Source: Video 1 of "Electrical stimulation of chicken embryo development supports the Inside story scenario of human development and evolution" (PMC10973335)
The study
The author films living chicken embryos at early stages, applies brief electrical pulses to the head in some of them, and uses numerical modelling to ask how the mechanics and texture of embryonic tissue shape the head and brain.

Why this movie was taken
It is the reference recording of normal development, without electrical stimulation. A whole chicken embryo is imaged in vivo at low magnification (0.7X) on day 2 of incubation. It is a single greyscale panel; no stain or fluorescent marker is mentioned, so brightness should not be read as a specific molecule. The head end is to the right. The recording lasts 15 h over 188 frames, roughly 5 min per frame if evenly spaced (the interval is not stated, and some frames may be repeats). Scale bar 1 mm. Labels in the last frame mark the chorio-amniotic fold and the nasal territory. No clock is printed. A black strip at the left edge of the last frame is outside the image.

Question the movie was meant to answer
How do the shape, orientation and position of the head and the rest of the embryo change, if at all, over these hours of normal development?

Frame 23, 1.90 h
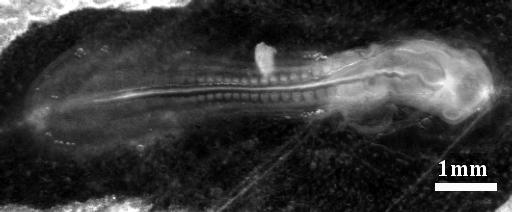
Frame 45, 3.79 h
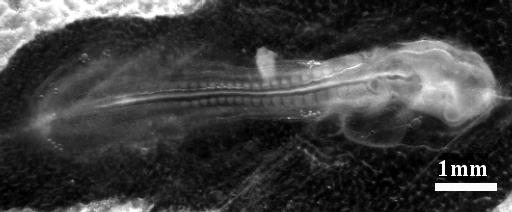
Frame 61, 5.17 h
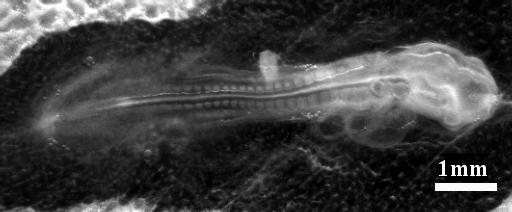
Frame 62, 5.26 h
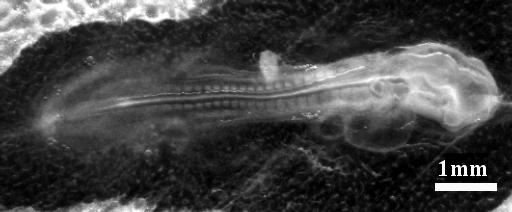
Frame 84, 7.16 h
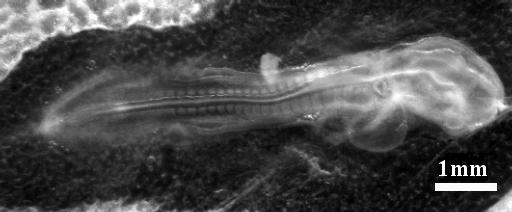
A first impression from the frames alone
The heart region swells smoothly before any beat is detected, then shrinks and varies once beating is seen. Seen: the outline spreads smoothly from about 3.2 h to 4.7 h, then differs from frame to frame and is smaller at 5.17 h. Known: hearts of this stage normally beat already, so the smooth early phase is unexpected. Inference: the heart may have been arrested or weak after handling or cooling, letting blood or pericardial fluid collect, and may then have recovered. The neck arch, flat since 1.9 h, rises only afterwards. Somites kept forming, so development was not stopped. This matters for a baseline recording because circulation may not have been normal in the first hours.

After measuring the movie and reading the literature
Control embryo's heart seems to stop, swell, restart
In one reference movie of one chick embryo, the heart flickers weakly as a beating heart would, then shows no detectable motion for roughly an hour and a half while it slowly swells, and then flickers strongly again.

What cannot be tested comes first: there is one embryo of this stage, no video-rate burst, no resolved blood flow and no temperature log. The claim is limited to this recording.

A chick heart begins to contract at about ten somites (abstract), so a day 2 embryo with a looping heart should be beating. Photographed every few minutes, a beating heart is caught at random phases and flickers against a steady body. That flicker serves as a crude pulse detector.

The first reader thought flicker was absent until about 5 h. It is not. With the trunk aligned, weak heart-shaped flicker appears in frames 1-37, though 47% of early triplets are quiet. At frames 38-40 the heart changes from bright and compact to dark and round, and flicker disappears. In 15 of 15 consecutive triplets from frame 41 the heart is no more variable than static trunk (frames 42-55: median ratio 1.00), while its rim moves out about 175 um with about 1 um jitter. At frames 56-57 the rim steps back and strong flicker returns (36 of 36 triplets in frames 63-98).

So the swelling is real but sits between two flickering phases. I read it as near-standstill in a relaxed, filling heart (about 0.7). Beating too weak to see, or fluid around the heart, remain possible. Repeated frames, lighting and unlucky sampling fit poorly.

Evidence against a clean story: the neck and, slightly, the trunk moved at entry; a brightness step occurs at 32/33, six frames earlier; a later quiet run of three exists; and stimulated Video 3 shows a quiet run of 20 with a cropped, moving heart. In Videos 11, 8 and 19 the detector does find flicker, in 97%, 79% and 68% of triplets. None of 5 other movies opened repeats the event, and none is a matched control.

The cause is untested. The Methods describe day 3 preparations, not the conditions of this recording. A delayed neck bend caused by the heart is not supported: the main rise begins over 4 h after restart. The hindbrain's small reversible shift may be simple pushing.

The passages read cite this movie only for normal head flexure, and the figures viewed do not show the pause; others could not be opened. The paper links heart strength to head flexure, so a likely circulatory pause in its reference movie is a useful caution. Reversible stopping of a disturbed embryonic heart is physiologically unsurprising (inference; no direct match found).

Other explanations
1. Beating continued, too weak to see at 16 um per px (about 0.12): jitter about 1 um bounds the stroke far below later strokes; only video-rate imaging could decide.
2. Heart had not begun beating before 38 and early flicker is tissue or compression noise (about 0.08): against, the maps outline the heart; for, early flicker is weak and half the triplets are quiet.
3. Pericardial fluid forms the swelling outline (about 0.1 as a separate cause, and possible as a contributor): heart wall and pericardium are not separable here; does not explain lost flicker.
4. Sampling luck, stroboscopic alignment or a changed frame interval (below 0.05): 15 quiet triplets against 0 of 36 in 63-98 and 3% in 103-173; would not give the simultaneous dilation. Interval is not printed.
5. Repeated or interpolated frames (below 0.02): no identical frames in 1-175; only 175-188 repeat one still.
6. Focus or illumination (below 0.03): whole-frame mean 60.6 to 60.1 at 38/39.

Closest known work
Nearest paper opened: PMC10973335 itself (the only one opened). Same: heart strength affects head shape; weakening or bleeding gives retrograde rotation. Different: induced, later stages, no standstill or swelling heart. Left as new relative to it: an apparent pause in its own control recording. Seen only as search abstracts, not opened: PMC6306789 (first contractions at 10 somites), PMC9047544 and PMC4117980 (surgical flow changes), PMC3936829 (heartbeat regularity and temperature in medaka), PMC7552607 (beating chick heart fragments). Six searches, plus none left, found no reversible standstill with distension in day 2 chick; they cover titles and abstracts only, so absence in print is weakly tested.

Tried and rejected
Plain frame differences: contaminated by drift and brightness; replaced by registered second differences. Coarse wall detection: erratic when the heart is contracted; kymographs and a tracker used instead. Early wall jitter as proof of early beating: rejected, compression streaks; the maps are better. Neck bend following the restart: not supported, the main rise starts near frame 110 (9.4 h), over 4 h later. Video 3: 14 repeated-still transitions removed, yet a quiet run of 20 remains. Video 8: heart at image edge. Video 19: weak detector (median 1.52). Video 6: no measurement made.

